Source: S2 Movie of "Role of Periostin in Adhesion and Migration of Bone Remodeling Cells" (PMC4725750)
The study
The authors overexpress periostin, a secreted extracellular matrix protein, in mouse bone-related cell lines and test what this does to cell adhesion, migration and gene expression.

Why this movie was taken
It is one of a set of time-lapse migration assays on different substrates; this one is on a dish coated overnight with type-I collagen. The cells are mouse pre-osteoblastic MC3T3-E1. A silicone culture insert kept two populations apart; removing it left a cell-free gap of nominally 500 µm. Left (labelled "control"): cells stably transfected with an empty vector. Right (labelled "periostin"): a stable periostin-overexpressing line (the text indicates clone P3). Both face the same gap and are filmed together. The image is greyscale transmitted light with no fluorescent marker described; the yellow words are labels. No clock or scale bar is printed. The paper follows these assays for up to 16 h, but the frame interval and exact duration of this file are not stated.

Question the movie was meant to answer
On type-I collagen, how do control and periostin-overexpressing cells each move relative to the gap, and does their migration differ?

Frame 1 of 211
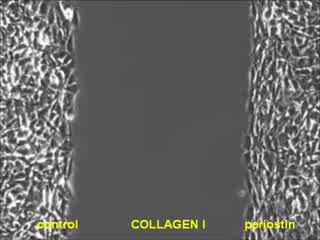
Two confluent sheets of MC3T3-E1 pre-osteoblasts face each other across bare type-I collagen: empty-vector cells on one side, periostin overexpressors on the other. In osteoblast-lineage cells generally, collagen-binding integrins link this matrix to actin. A cell with a free edge extends a lamellipodium, makes new adhesions, pulls on them and releases its rear, while contact with neighbours discourages protrusion back into the sheet. Periostin can bind collagen I and also αv integrins, so an excess could change how firmly cells grip, spread or crawl. Because it is secreted and both sheets share the medium, some could reach the control cells too.

At the start the gap is essentially cell-free and both margins are nearly straight, as the insert wall left them, with no broad protrusions resolved. Lifting an insert frees these cells largely without the damage of a scratch, so early movement should mostly reflect released space. The sheets already differ: periostin cells near the margin are slender and lie mostly parallel to it, whereas control cells are less uniformly aligned and look brighter, perhaps because they are thicker, rounder or more crowded. That could be the genotype, or just seeding density and alignment along the wall. Neither sheet's migration can be judged yet.

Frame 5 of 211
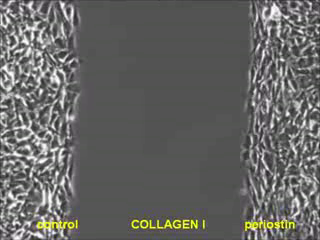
Neither sheet has begun to close the gap. The cells are changing shape and shuffling among their neighbours while both fronts stay essentially where the insert left them. The control sheet is the more visibly active: bright cells behind its margin dim and their outlines shift, and the bright, rounded cell at its upper edge gives way to flatter profiles. That fits cells flattening and regaining grip on collagen after the insert was lifted, though refocusing could contribute. It also suggests that part of the control sheet's initial brightness was a passing cell state rather than a fixed feature of the line.

On the control edge, one faint projection has just appeared over bare collagen, perhaps a first exploratory lamellipodium, but it is too small and brief to count as advance. Periostin cells at the margin keep their alignment along it, with at most a slight bulge. Deeper in that sheet one cell brightens sharply, possibly rounding for division or detaching. No difference in migration is evident yet.

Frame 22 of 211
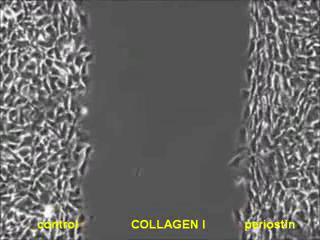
Both sheets have begun to enter the gap, in different ways. The control front has advanced by roughly a cell width along most of its length, and its straight edge has become scalloped as marginal cells lean out while staying joined to those behind. That fits released edge cells protruding, gripping collagen and drawing followers along, though relaxation of a crowded sheet could also push the front. The opposite margin's upper part stays put, so this is not stage drift.

In the periostin sheet, only a few cells along the lower margin angle outward over bare collagen. Most remain in rows parallel to the edge, and probably must turn before crawling forward. Firmer adhesion could hold them, but so could the initial alignment.

A rounded, bright control cell near the upper margin loses its sharp outline and spreads, possibly after division. The bright periostin cell noted earlier is no longer distinct and left no hole, making lasting detachment less likely.

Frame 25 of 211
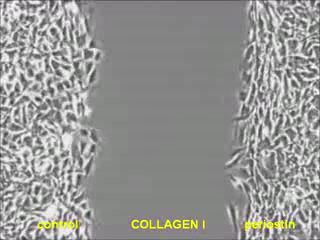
Both sheets are now moving into the gap, still in different styles. Control cells advance as two broad lobes, with marginal cells spread over collagen but joined to followers; the front lags between them, beside a rounded, bright cell. Such a cell may have weak traction there, though whether it is dying, dividing or just poorly attached is unclear.

Periostin cells extend as separate slender spindles. Those already angled outward reach slightly farther, and another at mid-margin now points obliquely into the gap, so escape from the edge-parallel rows is spreading upward. This weakens the idea that excess periostin simply locks cells down; initial alignment may only delay their turning.

Most of the change comes in one abrupt step that coincides with a brightness shift, then little follows, so a recording pause probably exaggerates the apparent speed. Opposing fronts both move inward, which argues against drift. A large bright control cell behind the lower lobe appears at that step, then shrinks, perhaps rounding and respreading. A pause would affect both lines alike, so the comparison still holds: averaged along the margin, the control front has moved about twice as far as the periostin front since the start, roughly 55 against 27 µm if the gap is 500 µm wide.

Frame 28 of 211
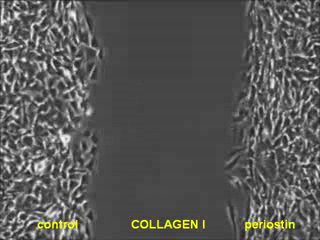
Neither sheet gains clear ground here. The control lobes and the leading periostin spindles hold nearly the same reach, so adhesion and traction have not yet produced another measurable step forward. At most, slender control cells along the upper margin lie slightly farther over the collagen. The oblique periostin cell at mid-margin looks less extended, but its outline is too weak to call a retraction.

The whole field darkens at once, bare collagen included, so this is an illumination change, not a cell response. The two sheets now look more alike in brightness, so I would no longer read the control sheet's early brightness as good evidence of thicker or rounder cells.

Three control cells stay distinctly bright against the darker field: the one in the notch between the lobes, where the front still lags, the one behind the lower lobe, and a larger one deeper in the sheet that was only a pale swirl before and now forms a bright ring around a dark centre. All are probably rounded and weakly spread, and the deep one seems to be newly rounding; division or death remains possible for each.

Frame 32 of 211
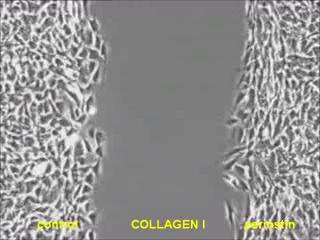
Both sheets are creeping forward again, and control cells now appear to feed their front from behind. Both control lobes reach slightly farther over collagen, while between them the rounded marginal cell is carried outward with its neighbours. Just behind it, several cells have drawn out into long profiles slanting toward the edge. Followers probably stretch and turn as adhesive, protruding leaders pull on them through cell-cell contacts, though they may also be crawling into space those leaders vacated.

A bright cell behind the lower lobe shifts toward the gap as well, while a larger one deeper in the sheet stays almost in place, so movement is strongest near the free edge.

Periostin spindles along the lower margin gain little. The oblique mid-margin cell is distinct and farther out, so its earlier apparent shortening was poor visibility, not retraction; the upper rows remain edge-parallel. The illumination has recovered, so this view can be compared with the equally bright one at frame 25: since then the control front has gained about 19 µm on average and the periostin front about 8 µm, taking the gap as 500 µm. The control sheet is therefore taking ground faster as a whole.

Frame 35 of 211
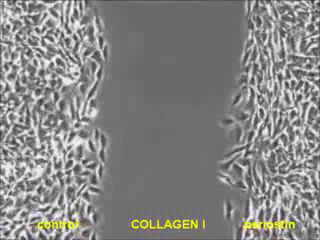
Both fronts gain ground, and the control cells rearrange as they do so. The oblique mid-margin periostin cell pushes a thin process farther over bare collagen, and the lower spindles also reach slightly deeper. Their gain continues after the field has darkened, so illumination alone does not explain it. It fits individual cells protruding and gripping collagen ahead of their rows, though only a few take part and most of the upper margin stays edge-parallel. The control margin moves outward along most of its length, by perhaps 6-9 µm on average, a step that is less conspicuous than the periostin spindles' because the whole sheet shares it.

Control marginal cells also lengthen and line up end to end, one stretching from the upper lobe toward the notch. Followers that slanted toward the edge swing nearly parallel to it, weakening my view that they were feeding the front. Tension between neighbours, or lateral spreading along the margin, could produce this. Edge-parallel alignment therefore need not reflect excess periostin.

The large bright cell deep in the control sheet loses its outline, probably by respreading; no daughters are resolved. The notch cell stays rounded.

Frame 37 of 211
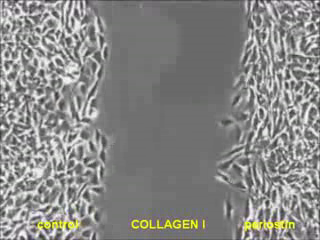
The control cells are reorganising behind an almost stationary front. The bright cell behind the lower lobe is no longer distinct, and its place is filled by darker, polygonal or elongated profiles joined to their neighbours. It has probably flattened back onto collagen, regaining adhesions, though neighbours could instead have covered the spot; no daughter pair is resolved. The notch cell is also smaller and less bright, perhaps starting to spread, but a rounded patch behind the upper lobe stays bright. Faint texture ahead of the lower lobe is too weak to call a lamellipodium.

The lowest outward-angled periostin spindle reaches marginally farther, while its companions and the mid-margin leader essentially hold position. The upper rows stay edge-parallel, so the lead still rests on a few cells.

The movie repeats an image here, so only one recorded step separates this view from the last, and so little advance does not mean the cells have paused. Such repeats are too small to explain the jump before frame 25, when cells in both sheets shifted about three to four times farther than in an ordinary step; a recording pause remains the better explanation.

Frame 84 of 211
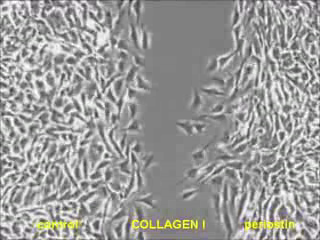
The gap is now closing from both sides, and the two lines differ clearly in how they do it. Control cells have advanced along their whole margin, filling the old notch and replacing the lobes with a more continuous, ragged front. Several marginal cells fan out over bare collagen, and those behind are more widely spread than deeper in the sheet. Protruding leaders probably draw followers forward while crowding eases.

Periostin leaders have travelled about as far, but as loosely spaced spindles or small groups with bare collagen between them. Recruitment has spread up the margin, yet the upper rows, still edge-parallel, have barely advanced. The control sheet has therefore covered more area, although the fastest periostin cells are not obviously slower. Excess periostin might weaken cell-cell cohesion or alter traction; initial alignment and clonal differences remain alternatives.

A bright, rounded periostin cell behind the mid-margin has just lost its outline, perhaps respreading; no daughters are resolved.

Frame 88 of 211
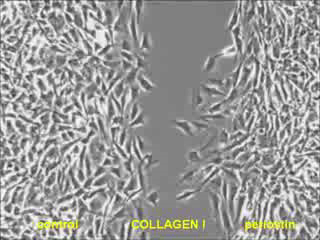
Control cells keep advancing by a fraction of a cell length, while most periostin leaders change shape more than they gain ground. Several control marginal cells reach slightly farther while staying in contact with followers. The lowest one draws its fan-like outline into a compact body farther out, as if its rear had released and caught up with its protrusion.

The foremost periostin cell hardly moves its tip but narrows from a broad shape to an oblique one, and the compact cell behind it elongates along the same line. The lowest spindle does gain, lengthening outward by about 20 µm while its trailing end stays close to a strand of cells running back to the sheet. In the upper pair, already joined end to end and to the margin, the outer cell stays out while the inner one shortens, so their contact is drawn into a thin tether. Such chains weaken my suggestion that excess periostin reduces cohesion: followers may be using leaders' contacts or tracks. Not all persist, as one mid-gap cell shortens and fades, perhaps retracting.

At the upper margin an edge-parallel cell bows slightly outward, but those rows still lag. The field darkened and recovered in between, so these small steps give no reliable speed difference.

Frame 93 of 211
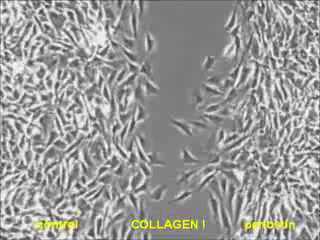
The periostin leaders are loosening their links to the sheet as they go on crawling. In the upper pair, the bright inner cell shortens back against the margin while the outer one holds its place, so their bridge has broken. The lowest spindle moves outward and clears the strand it had trailed. The chains I described are therefore at least partly transient, and reduced cohesion is again plausible, though ordinary rear release would look similar. The foremost cell narrows and extends its tip farther. Below it, a compact cell moves outward and becomes triangular with a trailing process, consistent with renewed polarity and traction.

Control cells gain too: one marginal cell extends a thin process over collagen, and the lowest fans out again after its compact phase, consistent with a protrude-and-contract cycle. Most others keep contact with followers. Deeper control cells also lengthen and rearrange, so movement is not confined to the edge. The upper periostin rows still lag, and neither front is clearly faster.

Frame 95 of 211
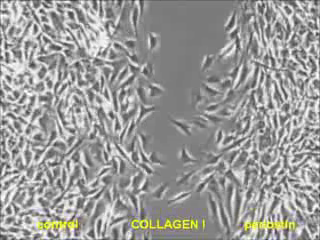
The control cells make most of the progress here, by renewing polarity at their free edge. One mid-margin cell that lay along the front branches and sends a process onto bare collagen, while the cell above it broadens from a slanted spindle into a fan and reaches slightly farther. Lower down, the cell that had only a thin process now shows a fuller body near the tip, as if its contents had followed the protrusion. Behind it, a slender follower lengthens toward the edge, probably stretched by its neighbours or crawling into space they vacated. Just behind the branching cell, a bright elongated body condenses and then shows as two bright bodies close together; these could be daughters separating, though two rounded neighbours would look the same.

Periostin leaders mostly hold position, although the lowest spindle lengthens a little. In the upper pair, the inner cell extends again toward the outer one, nearly touching it, so the broken bridge I described was probably a passing retraction and is weak evidence for reduced cohesion.

These changes build over only two recorded steps, so the control gain does not establish greater speed.

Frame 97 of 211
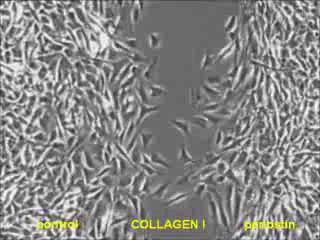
Leading cells on both sides are reshaping more than they advance, as extension and rear release fall out of step from cell to cell. The clearest control gain is low on the margin, where a cell draws out into a longer spindle reaching farther over collagen. Just above it, a slender edge cell becomes a compact triangle, probably having released its tail. Higher up, a fan-shaped cell narrows and points along the margin, so its outward polarity did not last.

The foremost periostin cell shortens and broadens, its tip pulling back slightly, while the lowest spindle draws in its rear without extending its front. The triangular cell between them sends its process along the gap rather than across it.

Among the followers, two rounded outlines appear side by side in the lower periostin group, and a bright pair sits behind the control edge. Either could be recent daughters, but no division is resolved. The changes arrive in one darkened refresh, so they give no speed comparison.

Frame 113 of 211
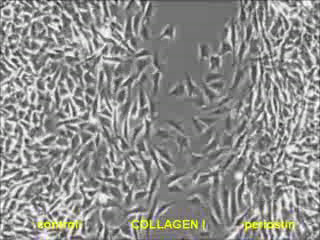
The gap is being bridged in its middle and lower parts, where scattered leaders from both sides now meet. Low down, the lowest periostin spindle crawls on by roughly 40 µm until it lies against the control edge. At mid-margin a small group fans out over collagen, but its foremost member is a control cell: it leaves the control edge, crawls about 60 µm alone and comes to lie beside the periostin cells. The older mid-margin periostin leader holds its place while other cells move in around and behind it. Neither line therefore bridges the gap alone, and close to the control edge a few cells can no longer be assigned to either, so counting who crossed is becoming unreliable.

Much of the control mid-margin now consists of long cells lying along the edge where several had pointed outward. Lateral tension or contact with oncoming cells could redirect their protrusions, though few contacts are resolved. Higher up, the isolated control cell crawls outward and becomes triangular, and control cells near it advance.

The upper periostin rows still lag, leaving the gap widest there. A rounded, bright periostin cell behind the lower group stays sharp, perhaps dividing or detaching, while bright control patches fade, possibly as cells respread.

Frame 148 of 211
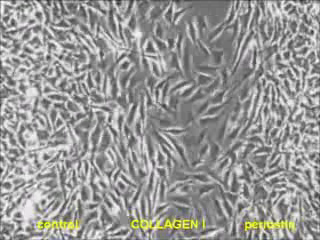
The part of the gap that had stayed widest fills from both sides, with the control sheet supplying the broader advance. Along its upper margin, control cells crawl out as many separate spindles and triangles with spaces between them, overtaking the cell that had run ahead alone, so the control front too has loosened into individual cells. Meanwhile a small group of periostin cells that had already left the upper margin moves on into the middle, and several spindles now lying there appear to descend from it. Open collagen in this upper strip falls from about two-thirds to about one-sixth. The upper periostin rows behind that group still lie largely parallel to their margin, with a few slender cells angled outward, and most of the remaining open collagen lies nearer their side, including a sparse patch behind the mid-margin leaders, where followers seem few or very flat. Excess periostin may slow recruitment, but the initial alignment could too.

At mid-gap the lines mingle and most cells can no longer be assigned. Lower down, arched cells span between the fronts, while long control cells still run mostly along the gap, consistent with redirection by contact or lateral crowding. Deeper control cells have also lengthened into streams. Bright patches there persist despite flickering illumination, perhaps rounded or piled-up cells.

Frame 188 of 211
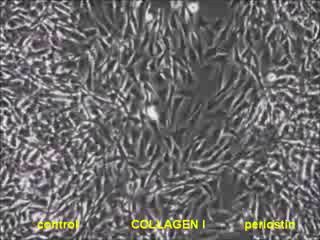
The two lines now form a nearly continuous but uneven cell layer, and the periostin side has loosened its edge-parallel rows. Slender cells slant obliquely into the gap from mid-margin, and higher up the rows have lost much of their order, although many cells there still run along the margin. The sparse patch behind the mid-margin leaders has filled considerably. Late recruitment favours delayed turning over a lasting block, so it weakens my suggestion that excess periostin holds followers back; contact with arriving control cells could also have helped.

In the lower half, cells line up in bundles across the former gap, probably because crowded spindles align with neighbours. Upper control-side cells are denser but mostly run along the gap. Small open areas remain at mid-gap, low near the periostin side and at the top; darkening hides thin cells and exaggerates some of them.

Several cells in the former gap have rounded and then lost their bright outline during this interval, and others are sharply rounded now, one at mid-gap becoming two-lobed. Division is possible and would help fill the gap, but so is detachment, and no separated daughters are resolved.

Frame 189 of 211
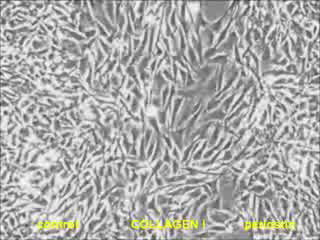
The two lines hold their positions over this single step; what changes is how much of the thin cell layer can be seen. The whole field brightens at once, open collagen included, so this is illumination rather than a cell response. With better contrast, long flat spindles show up across much of the mid-gap area that had looked sparse, and cells fill a dark patch low on the control side. Coverage was therefore already more complete than I judged at frame 188.

Truly open collagen now seems limited to a pocket at the top, a small one low near the periostin side and perhaps part of mid-gap. The top pocket has a smooth, concave lower rim where slender cells from both flanks meet, probably held under tension between their adhesions, though curved cell outlines alone could give this shape.

The two-lobed mid-gap cell now looks like one bright body, and the rounded periostin cell is lost among its bright neighbours. Glare may hide detail, but neither supports a completed division.

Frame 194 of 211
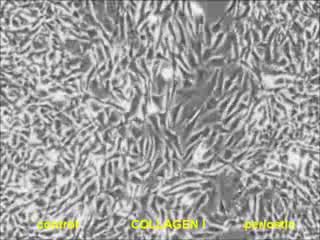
The cells have largely stopped advancing into the gap and are now reshaping within the crowded layer. The bright, rounded mid-gap cell loses its smooth outline and becomes angular, probably respreading on collagen as its adhesions re-form. Further up, on the control-facing side of mid-gap, another cell becomes bright and round and stays so, while a bright patch appears in the lower mid-gap toward the periostin side. Rounding for division is plausible for the first of these, since it persists despite the changing illumination, but no daughters are resolved, and detachment would look similar. Neither cell can be assigned to a line.

At the top pocket, the smooth rim of slender cells gives way to a compact cell body trailing a thin process toward the periostin flank. One attachment has probably released, which fits my idea of tension there. A small pointed cell now stands out in the low pocket, but the pocket stays open. The final darkening makes mid-gap look emptier, so I read no retreat into it.

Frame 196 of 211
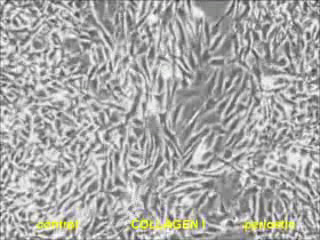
The mixed cell layer holds its position, while individual cells keep adjusting their shape and grip within it. The bright, round cell on the control-facing side of mid-gap loses its crisp edge and becomes a taller, blurred patch. This could be early respreading or elongation before it splits, but no daughters are resolved, so its rounding is now weaker evidence for division than I suggested at frame 194.

Below it, the angular cell also softens, and a small, smooth patch opens beside it between neighbouring spindles. Those spindles may have been pulled apart as the cell shifted its adhesions, though a very flat cell or image smoothing would look the same.

At the top pocket, the compact cell body is no longer distinct while its thin process persists, perhaps because the cell flattened or drew out along it. Both this pocket and the low one stay open, and neither line gains measurable ground.

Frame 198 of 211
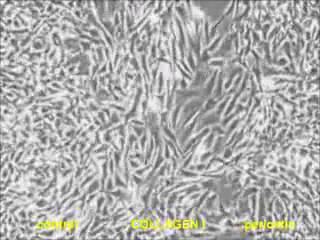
The mixed layer keeps its overall arrangement over what is only one recorded step, while cells inside it go on shifting about as much as in the steps before. Neither line gains measurable ground. The top and low pockets of open collagen stay open, and the thin process at the top pocket still reaches toward the periostin flank, so at least that contact is holding. Crowding probably keeps net advance small, because most cells now have neighbours on all sides and little free edge to protrude into, so their movement turns into local rearrangement.

The smooth patch between spindles on the control-facing side of mid-gap persists, making a small real opening or a very flat cell a little more likely than a momentary smoothing effect. The bright cell above it stays in place, but compression has turned its outline into a square block, so neither respreading nor division can be read from its shape, and my reading of elongation at frame 196 should carry little weight. Deep control cells show slight changes in outline, consistent with this continued small-scale motion.

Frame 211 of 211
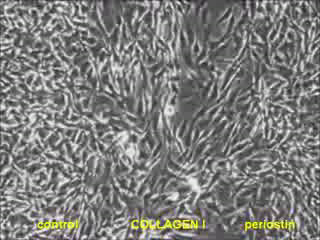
The mixed layer is still remodelling, and the last pockets of collagen are filling. Spindles on the periostin-facing side of mid-gap keep their ordered oblique bundle, while slender cells above them, beside the top pocket, slant farther toward the gap and line up with one another more closely, probably by aligning with crowded neighbours. Some of them reach into the top pocket, and the low pocket shrinks as cells close in from its edges, so remaining collagen is still being occupied. A smooth area at mid-gap persists, but darkening and compression could hide thin cells there.

The bright control-facing cell and the smooth patch below it are no longer distinct, so respreading and infilling are plausible. Another bright cell near the upper periostin side appears, stays bright for several recorded steps and then loses its outline, while a small ring-like cell stands out at mid-gap; no division is resolved.

Both lines migrate on collagen. Control cells advanced earlier along a broader front; periostin cells sent out scattered leaders and recruited many followers later. Initial alignment, mixing and shared medium leave periostin's role, and any difference in single-cell speed, unresolved.

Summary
MC3T3-E1 pre-osteoblasts crawl into free space by protruding over collagen, gripping it, pulling forward and releasing the rear. Neighbours steer or restrain that movement. At frame 1 two sheets face a bare gap; by frame 22 both are entering it. Control cells advance at first as a broad, joined front (frames 22–84), with followers elongating behind. The kymograph line, just inside the gap near the upper control margin, shows cells arriving at about frames 43–50 and occupying it thereafter. Periostin cells begin in edge-parallel rows and send out scattered spindles, mainly from the mid and lower margin. By frame 84 the control front has moved about 205 µm on average and the periostin front about 100 µm, taking the gap as 500 µm. By frame 93 the foremost periostin cells have crossed about as far as the average control front, roughly two-fifths of the gap. The lines meet low in the gap between about frames 97 and 113, and mingle by 148, while the control front also loosens. The upper gap fills from both sides. By 188 the upper periostin rows have lost much of their order, though many cells there still run along the margin. At 211 the layer is nearly continuous and still remodelling. No clock is shown and an abrupt jump at frame 23 suggests a recording pause, so times are frame numbers only.

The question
The movie answers this partly. Both lines migrate into the gap on collagen I, and as sheets they differ: control cells advance along most of their margin and cover about twice the area early on (frames 25, 84), whereas periostin cells send out separate leaders while many followers, especially in the upper rows, lag (frames 32, 84, 93, 148). The foremost periostin cells keep pace with the average control front (frame 93), so the movie does not show that individual periostin cells crawl more slowly. Late recruitment (frame 188) argues against a lasting block. The control sheet also leads in the companion movies on fibronectin and on an untreated dish, so its lead is not peculiar to collagen, although the lines occupy the same sides each time. Cause remains open: starting alignment and density differed, one line was filmed in each condition, the medium was shared, and unlabelled cells became hard to assign after about frame 113. Periostin was first identified in MC3T3-E1 cells [PMC13760452], so the control line may not be periostin-free.

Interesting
1. Periostin cells start in edge-parallel rows, and the rows that stay parallel recruit late (frames 1, 93, 148). Alignment may delay invasion because cells must turn first. A periostin margin more aligned than the control one is seen again in the fibronectin movie, so it may be a trait of the line rather than one seeding accident. The association is clear, the cause uncertain. Swap the lines between insert chambers, match density, use several clones and track cell orientation before and after escape.

2. Periostin leaders separate early, whereas control cells stay joined longer and loosen later (frames 93, 148). This could reflect weaker cohesion, different traction or simply local density. The difference is moderately clear; reduced cohesion is a guess, since one link stretched, broke and nearly re-formed, and single control cells also ran ahead (frame 113). Label membranes and cadherins, measure traction, and add periostin or block αv integrins in control cells.

3. Control cells swing along the gap, and mixed spindles later form oblique bundles (frames 113, 188, 211). Contact with oncoming cells, crowding or tension could redirect polarity. Alignment is clear, but few deciding contacts are resolved. Label the lines differently, film individual collisions, and compare with a one-sided gap and with local laser cuts to test tension.

